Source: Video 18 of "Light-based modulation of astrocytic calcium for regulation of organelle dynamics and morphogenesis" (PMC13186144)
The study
The authors use timed mercury-lamp illumination to evoke different calcium patterns in cultured primary rat cortical astrocytes, and film organelles at the same time to ask how calcium relates to organelle transport and to the growth of astrocyte processes.

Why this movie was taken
It belongs to the photobleaching experiments on organelle traffic in distal processes. Astrocytes express GCaMP6f (green, brighter when calcium rises) and LAMP1-mCherry (magenta, late endosomes/lysosomes). The white box marks the area where the mCherry was bleached with a 561-nm laser, so that labelled organelles coming in from outside can be followed. Left, 'Resting': no lamp stimulus. Right, 'Local': after a 4-s lamp illumination, the protocol used to evoke local calcium spikes. The grey strips below are kymographs (organelle position against time) and look the same in the first and last frames. Images every 0.5 s (Airyscan Fast); the printed clock runs from 0 to 84 s; playback 30 frames/s. Scale bar 5 µm. The two panels look like the same process, but the caption does not say so.

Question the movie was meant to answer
How do LAMP1 organelles move in and around the bleached region at rest and after the 4-s illumination, and what does the calcium signal do meanwhile?

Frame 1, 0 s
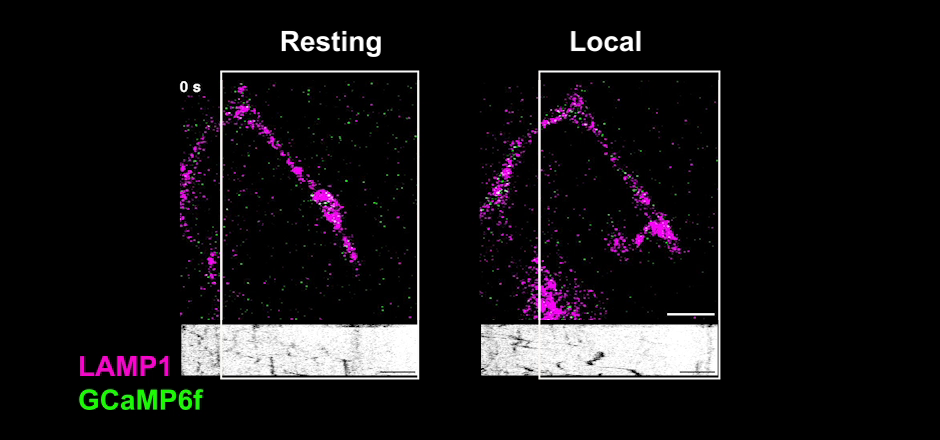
An astrocyte process carries late endosomes and lysosomes, marked by LAMP1-mCherry, along a thin shaft toward its distal end. In astrocytes and other cells, kinesins and dynein move these organelles along microtubules in both directions, with many pauses, supplying degradative capacity and membrane far from the soma. Calcium can alter this traffic through motor adaptors, tethering or the cytoskeleton; which of these might act here is unknown. Bleaching the boxed mCherry should darken resident organelles without removing them, so labelled ones crossing the border can be recognised as arrivals.

At 0 s, LAMP1 signal still lines the bent process inside both boxes and is densest in a distal swelling at rest and in a forked distal end in the Local panel. Bleaching is therefore either yet to come or incomplete; one frame cannot tell. If this is the same process, its distal end has changed shape between recordings, and a broad LAMP1-rich patch now lies across the lower box border, perhaps part of a neighbouring process or cell.

GCaMP6f gives only sparse specks, many outside the process and so mostly noise. Calcium appears low in both panels, with no local spike yet visible after the lamp. Organelle movement cannot be judged from a single frame.

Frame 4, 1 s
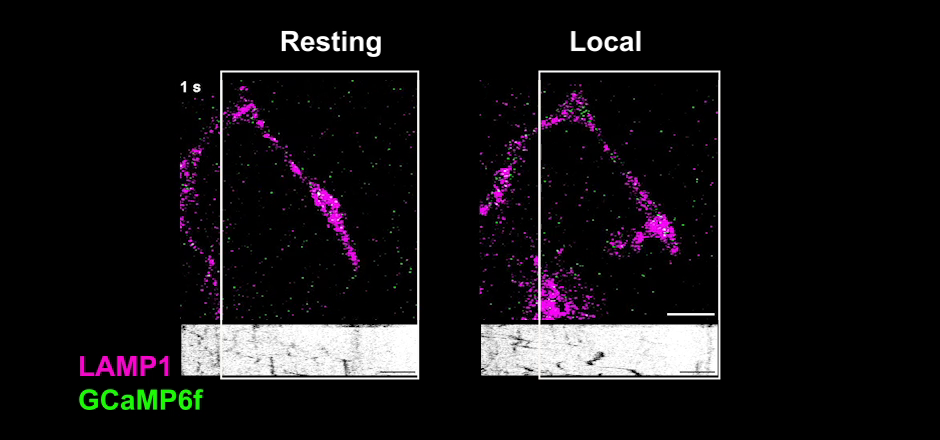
The LAMP1 compartments stay essentially in place over this second: the distal swelling at rest, the forked distal end in the Local panel and the broad patch at the lower border all keep their positions. The grain within them rearranges from image to image, so the clumping along the shaft and in the limb outside the box cannot be read as transport. In other cells, motors carry late endosomes at roughly 0.5 to 1 µm/s, so one short run would cover at most about a fifth of the scale bar. Pausing or tethered organelles, or short runs hidden in this noise, would look the same.

LAMP1-mCherry has not dimmed inside either box, so these organelles cannot yet be separated into residents and arrivals. In the Local panel a few more GCaMP6f specks lie at the bend of the process. They could mark a small calcium rise, but they are too sparse and too brief to call a spike.

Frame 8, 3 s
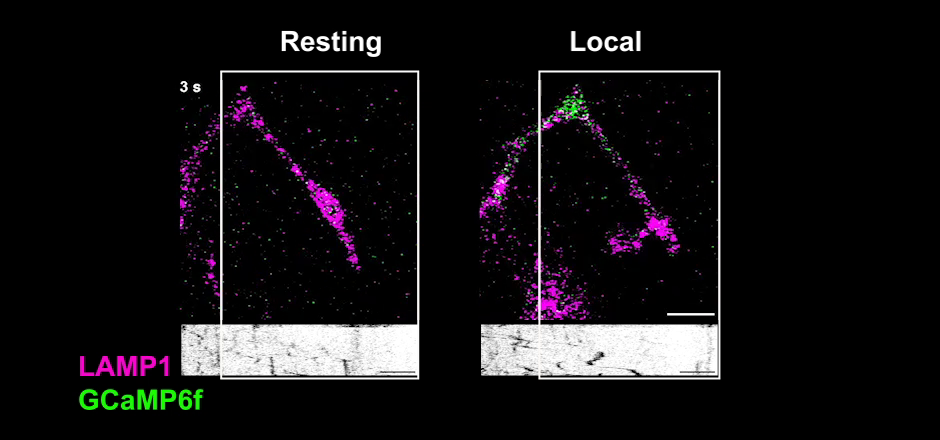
The Local process now raises calcium in a restricted stretch. GCaMP6f first brightens along the limb outside the box at 2.5 s, and half a second later is strongest at the bend, with weaker signal continuing into the shaft beyond it. The distal fork and the broad patch at the lower border show no comparable rise, and the resting process stays quiet, so this looks like a genuine local calcium event.

The sequence suggests spread toward the distal end over roughly 8 µm, or about 15 µm/s, within the range of calcium waves in other astrocytes. Regenerative release from the endoplasmic reticulum is a plausible carrier, but two neighbouring sites firing in turn, or calcium entry, would look similar at this sampling.

Most LAMP1 compartments hold their positions, and neither box shows bleaching. In the Local limb, however, a cluster starts to slide proximally from about 2 s and covers roughly 1 µm by 3 s, away from the box. It begins moving about when limb calcium rises, too close in time to say which came first, and it moves through the event rather than stopping.

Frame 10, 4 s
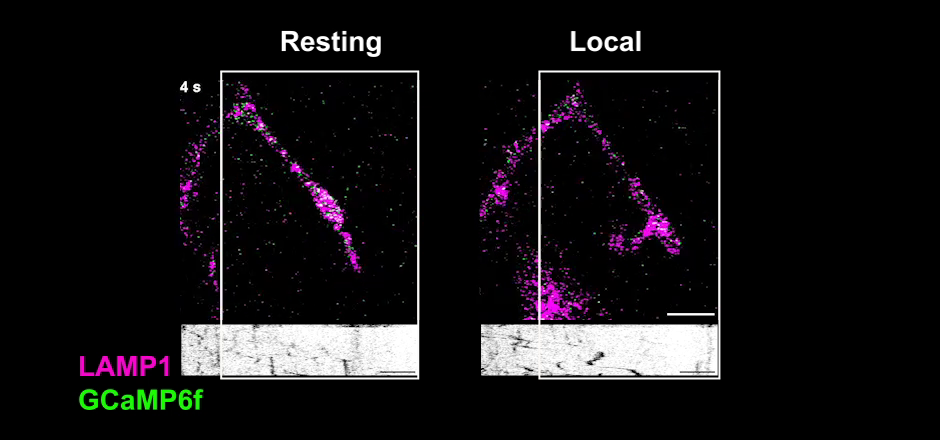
The Local process passes its calcium event to the distal end and then shuts it off. At 3.5 s GCaMP6f falls sharply at the bend while it rises in the shaft and at the base of the fork, so the event has travelled from limb to fork in about a second; by 4 s only a weak remnant is left at the fork. GCaMP6f itself takes a few tenths of a second to decay in neurons, so calcium may have fallen even faster. Diffusion out of this small volume, buffering, and pumping into the endoplasmic reticulum or out of the cell probably share the work.

The resting process fires an event of its own, without the lamp. GCaMP6f climbs about sixfold in the distal swelling at 3.5 s, and at 4 s also fills the shaft and the bend, some 15 µm away, while the limb stays dark. LAMP1 signal in the swelling is unchanged, so this is calcium and not brighter mCherry. Distal calcium can therefore rise spontaneously.

In the Local limb the LAMP1 cluster keeps sliding proximally, to nearly 2 µm from its start. Other compartments hold their places, undimmed inside the boxes.

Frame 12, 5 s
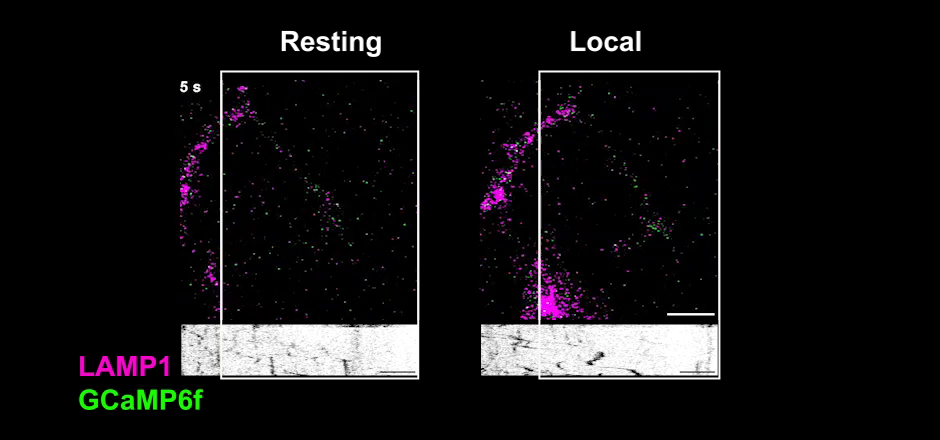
The distal LAMP1 organelles lose their mCherry signal in both panels within half a second, so bleaching happens just before 5 s and the movie began with a pre-bleach baseline. Shaft, resting swelling and Local fork darken together by roughly 80%, far too abruptly for transport or lysosome loss. The organelles are probably still there with photodestroyed mCherry, and faint leftover signal still traces the process.

LAMP1 persists outside the box, but also at the bend and in the broad lower patch inside it, so bleaching did not fill the drawn box evenly. The bend keeps more than half its signal several micrometres past the border, too far for motors to refill in half a second, so those organelles are survivors rather than arrivals. Newcomers are best judged along the dark shaft beyond the bend.

The resting calcium event ends in the same interval. It fades from the bend at 4.5 s while the swelling still glows, and is gone by 5 s. GCaMP6f at the quiet Local fork does not drop with bleaching, so the laser probably did not just erase the indicator; calcium was probably cleared, although the bleaching step may have lasted longer than the clock counts. The Local event preceded bleaching by about 2 s.

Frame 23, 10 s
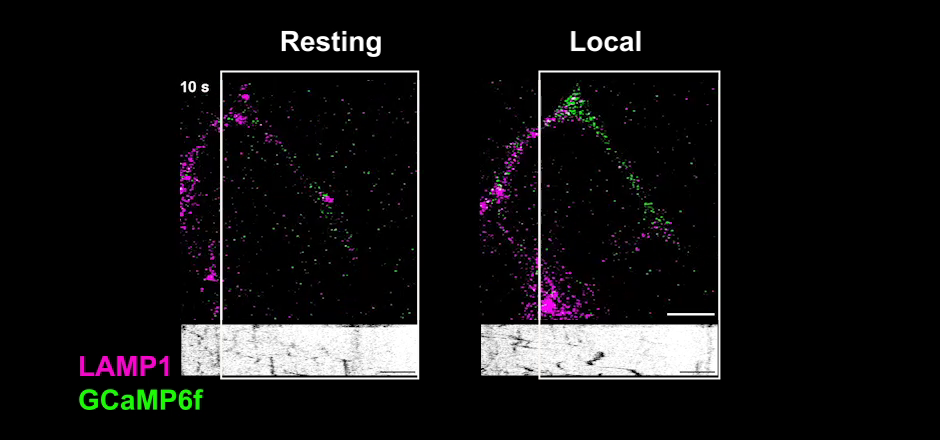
The Local process fires calcium again, and two ends of it light before the middle. GCaMP6f climbs at the fork and adjoining shaft at about 7.5 s and stays high there until about 9.5 s. From 9.5 to 10 s the limb outside the box brightens, and the bend follows, peaking at 10.5 s with signal continuing into the shaft. The limb-then-bend order repeats the first event, so the bend was probably recruited from the limb; a wave running back from the fork could still have helped. The fork, which fired last in the first event, can evidently start one. The resting process was bleached too and shows no comparable rise, so bleaching alone is an unlikely trigger.

The Local limb carries its LAMP1 cluster on to the proximal end of the view by about 7 s, a proximal trip of about 5 µm in all at a little under 1 µm/s, as expected of dynein if microtubule plus ends face the tip. LAMP1 organelles do not visibly refill the Local shaft. At rest, a compact LAMP1 cluster sharpens at the near edge of the swelling by 9 to 10 s. A run from the bend would need over 2 µm/s, so it is more probably an incompletely bleached resident than an arrival.

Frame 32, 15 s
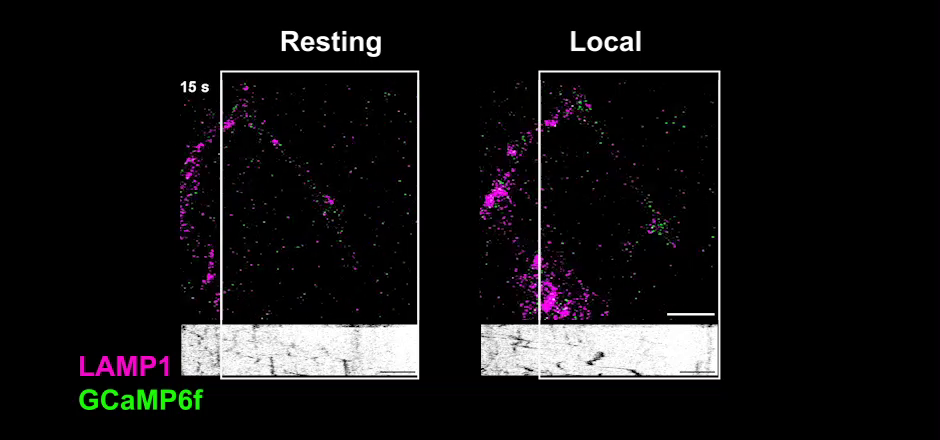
The Local process fires a third, weaker calcium event and then quiets. GCaMP6f at the bend collapses within about a second of its 10.5 s peak; from 12 s the fork and adjoining shaft brighten again, with a short limb rise at 12.5 s and the fork highest at 13 s. By 15 s only a little signal remains at the fork. Repeated firing there suggests an excitable distal site, perhaps emptying and refilling endoplasmic reticulum stores. The bend stays dim this time, perhaps still refractory or because the spread was weaker. The resting process shows no comparable event.

A compact LAMP1 cluster in the Local limb probably crosses the box border, moving roughly 2 to 3 µm between 10 and 13 s, then holds, as in a motor-driven run and pause. The cluster parked at the limb's proximal end sets off toward the border at about 14 s.

At rest, a compact LAMP1 cluster leaves the bend at about 12.5 s and runs outward into the dark shaft, roughly 4 to 5 µm by 15 s, or nearly 2 µm/s. It starts from where bleaching spared the residents, so it need not be an arrival, but it shows that fast outward transport needs no calcium event. The resting distal cluster recurs in place, supporting an unbleached resident.

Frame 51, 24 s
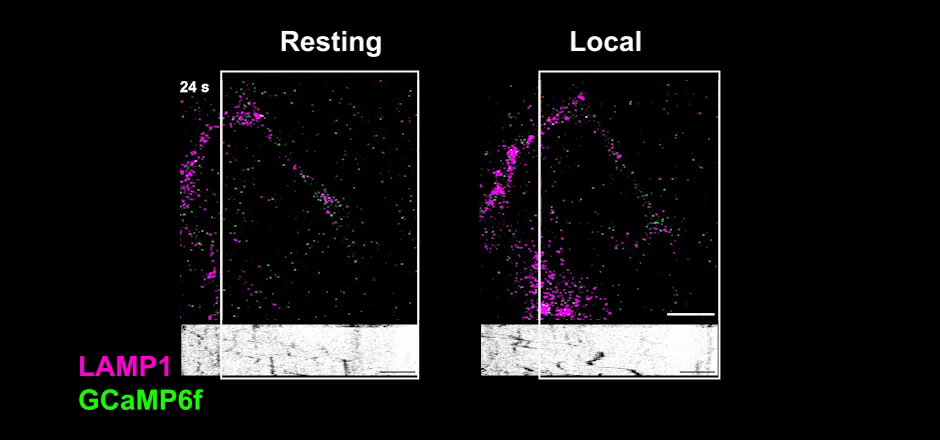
The Local process stays calcium-quiet in its distal part after the third event. GCaMP6f lingers at the fork to about 15 s, then becomes sparse, while the limb outside the box gives only weak flashes near 17.5 and 19.5 s. Firing every 4 to 5 s thus gives way to a pause, perhaps because stores must refill or the lamp's effect is fading. A few specks at the resting swelling near 21 s are no clear event.

In the Local limb, a LAMP1 cluster detaches from the dense proximal clump and runs about 3 µm toward the border between 15 and 18 s, at roughly 1 µm/s or a little more. It then creeps only about 1 µm farther by 24 s, while a smaller organelle ahead of it waits just outside the border. Together they form a chain reaching the box, built by a run, a slow-down and an organelle already there. The shaft beyond the bend regains only isolated specks.

At rest, the organelle that had run outward reverses at about 16 s and is back at the bend by 19 s, about 5 µm at nearly 2 µm/s, as when opposing motors take turns on one organelle. A limb cluster then advances about 3 µm toward the border from 19 to 24 s. Bend LAMP1 strengthens from about 21 s, but no crossing can be traced.

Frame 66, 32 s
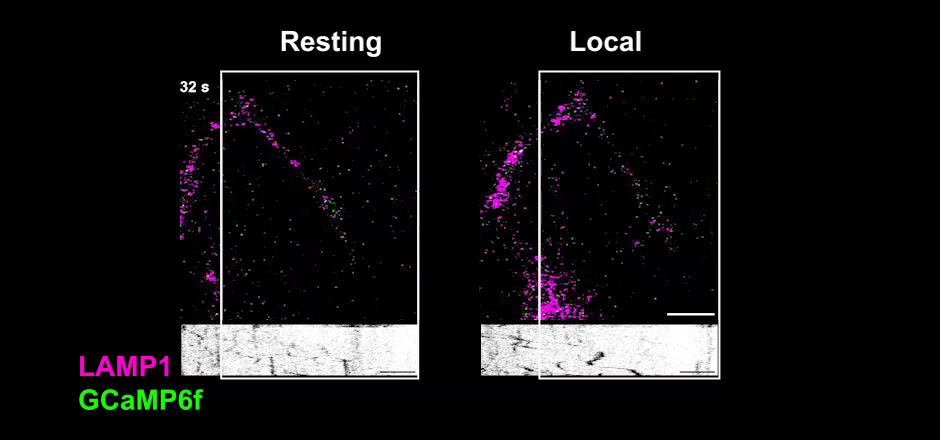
The Local process now delivers LAMP1 organelles into the bleached region. A small organelle waiting at the border crosses at about 27 to 28 s; the organelles behind it then stretch out of the limb clump and bridge the border at 29 to 29.5 s. By 30 s a compact group lies inside, separated from the limb, and at 32 s it has edged closer to the bend. That is roughly 3 to 4 µm in 8 s, about 0.5 µm/s on average but fastest around 28 to 29 s, consistent with a motor-driven run and then slowing. Most of the limb clump stays behind and draws back from the border, so probably only some organelles engage outward motors. Another cluster appears at the limb's proximal end near 28 s and advances slowly, probably as resupply.

The Local limb fires a brief calcium event of its own at 26 s, which does not spread to the bend or fork and fades within about a second. Entry follows it by 1 to 3 s, so calcium could have helped release these organelles, but one pairing may be chance. The resting process stays quiet.

In the resting process, a limb organelle comes up to the box border by 26 s, and one waits there at 32 s. LAMP1 at the bend thins while small clusters appear along the shaft, some perhaps moved outward from the bend.

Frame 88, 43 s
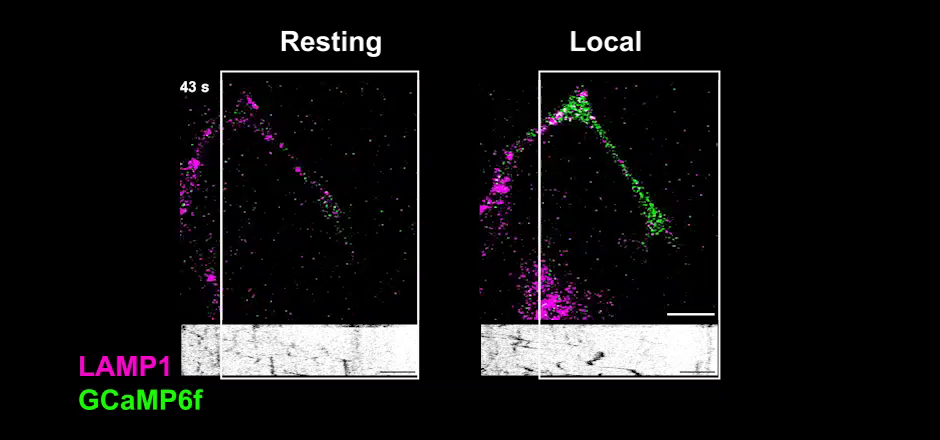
The Local process fires its broadest calcium event so far, and it starts at the distal end. GCaMP6f begins to rise at the fork at 41.5 to 42 s, reaches the adjoining shaft by 42.5 s, and by 43 s fills the bend, shaft and base of the fork, about 15 µm, with much less in the limb. The rise therefore spreads from the fork toward the bend, the reverse of the first event, covering the last stretch at some 15 to 20 µm/s. Refilled endoplasmic reticulum stores could explain the larger response, but renewed calcium entry is possible. The resting process stays quiet.

The LAMP1 group that entered the Local box has stalled just inside the border. Behind it, the main limb cluster first backs away about 2 µm, turns at about 34 to 35 s, and runs back to the border at roughly 0.5 to 1 µm/s, crossing at 40 to 42 s to meet the stalled group. This second entry begins about 7 s before the spike, so the spike did not start it. The Local shaft remains largely unfilled.

At rest, the mid-shaft cluster moves about 2 µm outward by 35 s and then barely moves. The organelle waiting at the border leaves at about 40 s and travels some 4 µm back toward the soma by 43 s, at over 1 µm/s.

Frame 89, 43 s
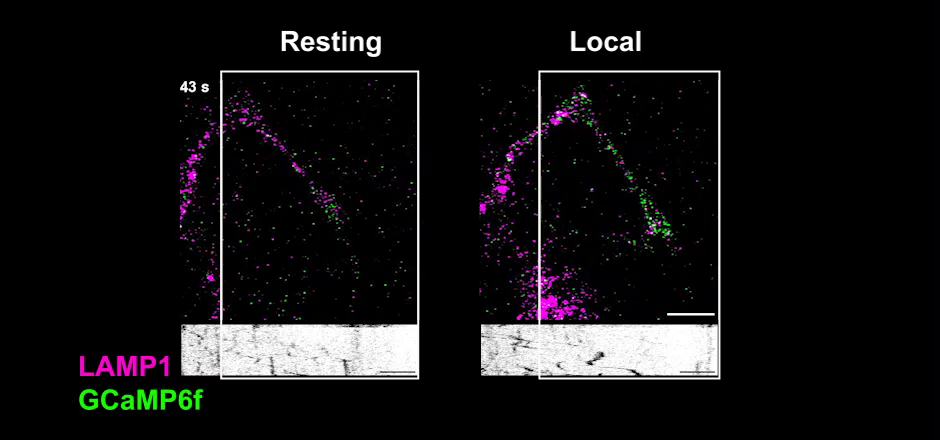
The Local process shuts off its broad calcium event within about half a second. GCaMP6f drops steeply at the bend and along the shaft together, while the base of the fork keeps the most signal. The limb does not brighten as the bend fades, so the event shows no sign of travelling on toward the proximal process. A near-common fall over much of the stretch suggests that release or entry stops there at about the same time, with local pumps and buffers then clearing calcium. Diffusion alone would be slow to empty such a length. The fork fired first yet fades last, so it probably keeps releasing or admitting calcium for longer, or clears it more slowly.

The LAMP1 organelles between border and bend shift by no more than about 0.5 µm as calcium falls, and the main limb clump holds, so the spike has no immediate visible effect on them. In the resting process, the organelle that left the border keeps moving proximally along the limb, LAMP1 at the bend looks more scattered but within the frame-to-frame flicker, and calcium stays low.

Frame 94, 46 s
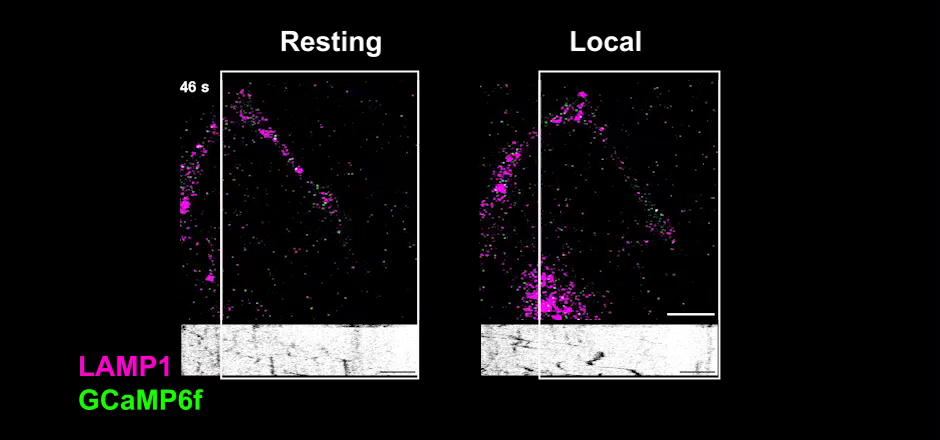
The Local process finishes shutting off its calcium event, and a LAMP1 organelle inside the box reaches the bend. GCaMP6f clears from the shaft first and lasts longest at the fork, falling to sparse specks by about 45 s, so this distal site recovers last as well as starting the event.

The LAMP1 group between border and bend parts as calcium falls: one cluster stays just inside the border while a compact one moves roughly 2 µm to the base of the bend between 44 and 45 s. That fits a motor-driven run at about 1 to 2 µm/s. The moving cluster is most simply the organelle that had just crossed the border, carrying on past the group that stalled earlier. It was already moving before the spike, so calcium need not have halted and then released it. The link to the limb thins, while the main limb clump stays put. The shaft beyond remains mostly unfilled.

The resting process shows stronger motility without a spike: the limb organelle completes its proximal run, covering another 4 to 5 µm by 46 s at close to 2 µm/s, as expected of dynein if minus ends face the soma. About 8 µm now separates it from the border it left. The mid-shaft cluster holds its place.

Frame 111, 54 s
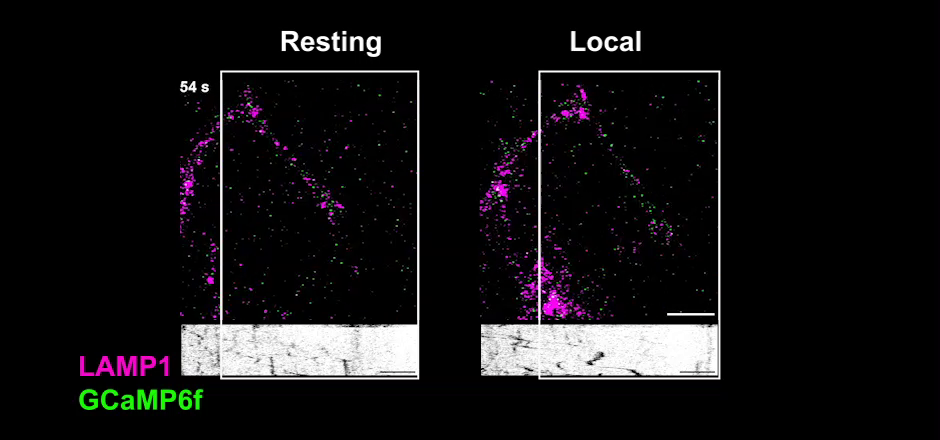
The Local process is between large calcium events, and its brighter LAMP1 organelles settle at the bend instead of continuing distally. The cluster that reached the bend near 45 s stays there for about 8 s, shifting by 1 µm or less, and the rest of the group draws toward it, while the main limb clump also holds. The bend may be a pause site where microtubules end, cross or offer tethers, though unbleached residents were already there. A much fainter LAMP1 cluster does go on: from just past the bend it advances about 6 µm along the dark shaft at roughly 0.75 µm/s, so dim organelles may pass where bright ones wait. It is near the noise, but it keeps one speed over many images. GCaMP6f rises briefly in the limb at 54 s, without clear spread to the bend or fork.

At rest, the long-paused mid-shaft LAMP1 cluster starts outward at about 47 s, has gone 1 to 2 µm by 51 s, and then speeds up to reach the swelling by 54 s, about 5 µm in 7 s. It resumed outward transport without a calcium spike and carries LAMP1 the full length of the bleached resting shaft.

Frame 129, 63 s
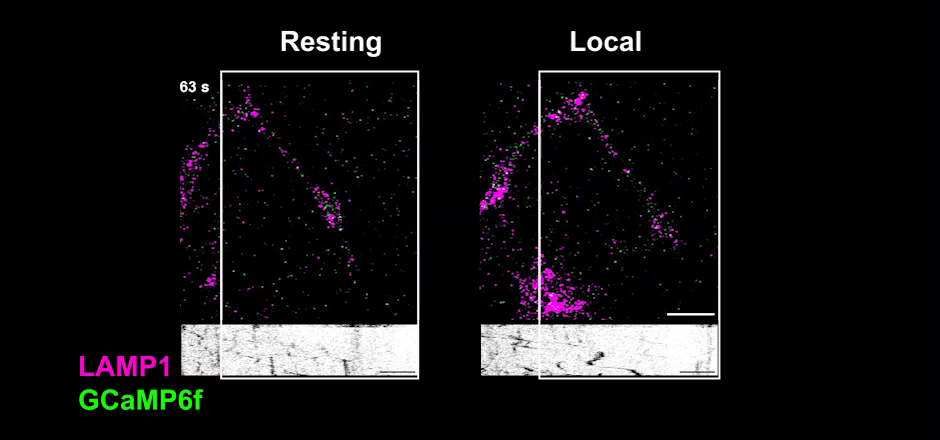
The Local process stays between large calcium events, and its brighter LAMP1 organelles still hold up at the bend. GCaMP6f in the limb has fallen back after its brief rise, and specks along the shaft and fork stay sparse. The faint cluster travelling along the shaft approaches the fork by about 58 s and is then lost among residual signal, the nearest thing so far to delivery at the distal end. At the bend the two clusters meet at 58 to 59 s and have parted again by 60 to 63 s: one moves up to the tip of the bend, about 1 µm back, and another sits about 2 to 3 µm inside the border. Opposing kinesin and dynein activity could produce such reversals, and the two may have exchanged identity where they met. The limb clump lengthens proximally from about 59 s, through backward movement or fresh supply.

At rest, organelles move both ways. A limb cluster probably runs about 5 µm outward between 54 and 58 s and stops short of the border. At the swelling, compact LAMP1 signal at the near edge at 60 to 61 s gives off a cluster that heads proximally and lies roughly 3 µm inward by 63 s, over 1 µm/s, while the edge itself keeps some signal. Neither run has a calcium spike.

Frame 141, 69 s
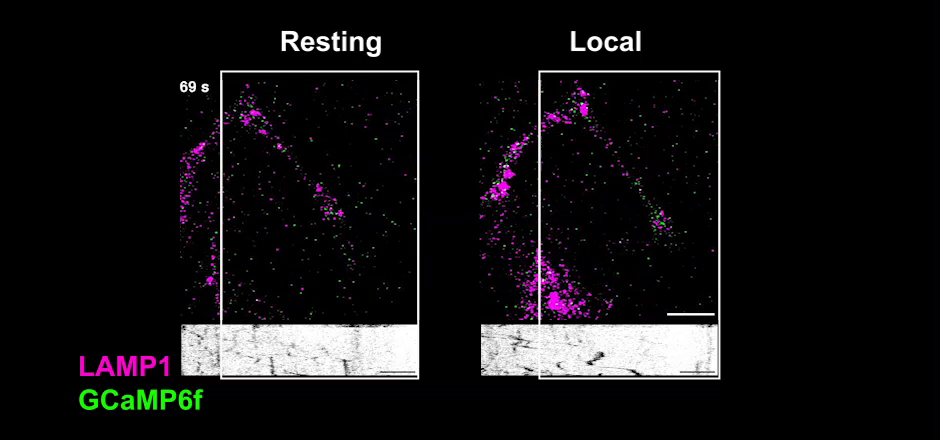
The Local process fires another calcium event, and it travels from limb to fork. GCaMP6f rises in the limb at 67 s, at the bend at 67.5 to 68 s, and at the fork and adjoining shaft at 68.5 s, some 27 µm in about 1.5 s, or close to 20 µm/s. This repeats the order of the first event and reverses that of the broad one at 43 s, so this process can start calcium at either end. By 69.5 s the shaft has largely cleared while the fork still glows, so this site again recovers last. The response is smaller than at 43 s, which could mean that less calcium was released or that it spread poorly.

The Local limb receives a new LAMP1 cluster from its proximal end at 64 to 67 s, before the event. From about 68.5 s a compact cluster leaves the main clump and moves about 2 µm toward the border by 69.5 s, consistent with a motor-driven run. It follows the limb's calcium rise by 1 to 2 s, which leaves a link possible but unproven. LAMP1 just inside the border stays, while the bend cluster shifts about 1 µm outward.

At rest, calcium stays low. The organelle that left the swelling's near edge pauses at 64 to 67 s, then moves a further 2 to 3 µm proximally by 69 s, back along the bleached shaft.

